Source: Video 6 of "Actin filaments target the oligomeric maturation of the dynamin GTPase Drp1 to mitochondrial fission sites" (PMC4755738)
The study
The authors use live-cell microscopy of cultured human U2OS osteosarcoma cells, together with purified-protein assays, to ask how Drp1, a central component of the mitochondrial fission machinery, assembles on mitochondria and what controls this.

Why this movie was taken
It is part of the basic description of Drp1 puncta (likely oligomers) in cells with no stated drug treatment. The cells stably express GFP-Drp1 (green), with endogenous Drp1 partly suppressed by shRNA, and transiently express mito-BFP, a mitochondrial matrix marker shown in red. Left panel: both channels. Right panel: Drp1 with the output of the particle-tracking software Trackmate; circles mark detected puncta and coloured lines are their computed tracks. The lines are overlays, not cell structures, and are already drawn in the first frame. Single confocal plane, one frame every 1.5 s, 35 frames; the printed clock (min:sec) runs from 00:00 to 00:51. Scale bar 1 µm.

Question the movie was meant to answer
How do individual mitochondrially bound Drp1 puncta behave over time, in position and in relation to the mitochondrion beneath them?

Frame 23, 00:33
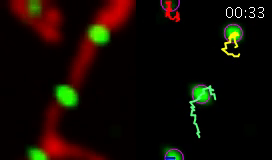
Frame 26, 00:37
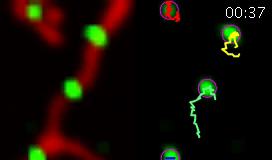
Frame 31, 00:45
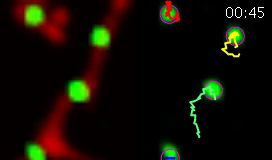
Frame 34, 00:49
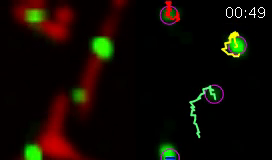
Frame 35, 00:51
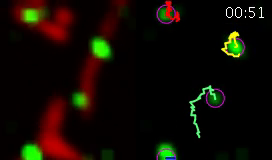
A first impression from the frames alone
Matrix ends appear side by side about 4-6 s before Drp1 signal falls, so scission may precede Drp1 loss. Frames: at 00:43 (frame 30) the upper tubule ends in a blunt swelling beside the still bright punctum. From 00:45 (frames 31-33) its matrix runs down the flank past the punctum while the neck enters from the other side. GFP-Drp1 falls only at 00:49 (frame 34), when an open gap is visible. Inference: the tubule may have separated, at least at the matrix and inner membrane, by about 00:43-00:45. The Drp1 assembly would then have bridged or held the two ends for several seconds. A sharp kink or late constriction hidden under Drp1 would look similar. Known: Drp1 oligomers usually mark the cut and later shrink or split, and a GFP tag may slow disassembly. A lag between matrix separation and Drp1 loss would bear on whether Drp1 release is part of scission or follows it.

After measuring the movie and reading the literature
Mitochondrial ends overlap before Drp1 fades
In one dividing mitochondrion the two ends lie side by side around a bright Drp1 spot for about 4.5 seconds before the spot fades, but the ends visibly part only as it fades, so the movie cannot say whether the cut came before Drp1 was lost.

The deciding test, an outer-membrane marker or matrix exchange in this same event, cannot be run on this movie. What follows is one event in one cell.

Drp1 assemblies mark where mitochondria are cut. Does Drp1 let go with the cut or after it? The first reader saw two matrix-filled ends lying side by side while Drp1 was still bright.

That picture is real. At 00:43 the upper tubule ends bluntly beside the punctum; at 00:45 its tip has moved 0.3-0.4 µm past it in one step, whatever intensity cut-off of 35 to 65 is used, and relative to both puncta. Drp1 stays bright through 00:48 and drops 75% at 00:49, while two of three other puncta brighten. The remnant stays on the upper tip, and the paper's 60 s panel shows it nearly gone. The lag from overlap to Drp1 loss is about 4.5 seconds.

Whether the cut came first is undecided. For an early cut: the sudden tip movement looks like a freed end, the tip went on sliding while Drp1 was bright, and the red between the tubules is no more than two separate blurred tubes would give. Against it: the two tubules move apart sideways only from 00:49, the same frame in which Drp1 falls. The dark matrix zone under Drp1 cannot date a cut, since it was there from about frame 20 in an unbroken line and also at the upper punctum, which never divided. Clipped green and a compressed file weaken red beneath the spot.

Other movies do not repeat it. In both outer-membrane fissions (2 of 2) Drp1 collapses in the first frame with a gap, but sampling is 4.5 s. In the one matrix fission, Drp1 was already falling when matrix continuity broke, and no long matrix-poor stage came first. So 0 of 3 scorable fissions support a lag.

My leaning, inferred and only slightly preferred, is that a thin link under Drp1 survived until 00:48-00:49 and broke as Drp1 was lost. An earlier inner cut with Drp1 holding the ends, or a kinked continuous tubule, remains possible.

The paper shows the event in Figure 3A without comment on timing, and already reports Drp1 persisting on new ends, sometimes on one only. Inner-compartment constriction before division, membrane decoupling under force, disassembly-resistant GFP-Drp1 and DRP1 splitting after fission are published. What is left as new is one geometry and one interval.

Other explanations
1. The inner compartment or the whole tubule was severed by about 00:45 and Drp1 held the ends until 00:49 (the first reader's idea): 0.33. For: the one-step tip jump at frame 31, and no excess red between the tubes (frame 33, 8 px below the punctum: 41 observed, 57 fitted). Against: the sideways gap does not widen until frame 34; the gap test cannot date a cut, since the matrix dip under Drp1 was as deep at most of frames 20-29 (ratio 0.48-0.60, one 0.84) in a single line of mitochondrion, and the undivided upper site dips too; 0 of 3 scorable fissions in other movies show it.
2. A continuous kinked or hairpin tubule, or overlap in depth, until frame 34: 0.17. One confocal plane and blur near the spacing leave it open. The tip step could then be a loop bending into the plane.
3. Drp1 fall is focus or detection flicker: 0.05. Against: two of three other puncta rose and the 60 s panel shows continued loss.

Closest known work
Nearest: PMC4755738 (source, opened): Drp1 persists on new mitochondrial ends after fission, including one-sided inheritance. New here: only the geometry and timing of one event, with ends overlapping for about 4.5 s around one unsplit spot.
PMC13364638 (opened, passages): mEGFP-DRP1 intensity at and after fission, n=3; splits into roughly equal halves on both tips. Differs: here the remnant is on one tip only.
PMC7479153 (opened, passages): GFP-Drp1 oligomers resist disassembly, and persistence at division sites is called likely aberrant; a caution for the lag.
PMC5472732 (opened, passages): inner-compartment constriction with inner and outer membranes dissociating before division, in neurons.
PMC10998583 (opened, passages): pulling force decouples the two membranes, making matrix-free segments later cut with DRP1 involvement.
PMC6286342 (abstract only): Drp1 alone constricts and severs tubes.

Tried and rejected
Matrix dip under the punctum as a clock: rejected, about as deep from frame 20 and present at the undivided upper site. Connectivity threshold: rises at frames 32-33 (52, 53) and falls at 34-35 (28, 14), but two blurred parallel tubes explain the rise. Effect of green on red: weak correlation (-0.28 and -0.08), inconclusive because of clipping. Global dimming at frame 34: rejected. My first Video 8 measurement lost the moving spot (9,122 to 1); replaced by whole-spot segmentation (14,436 to 766). My first wording that the ends were held at a constant distance was narrowed to sideways distance, because the tip slid lengthwise. Threshold 80 for the tip failed at frame 31.

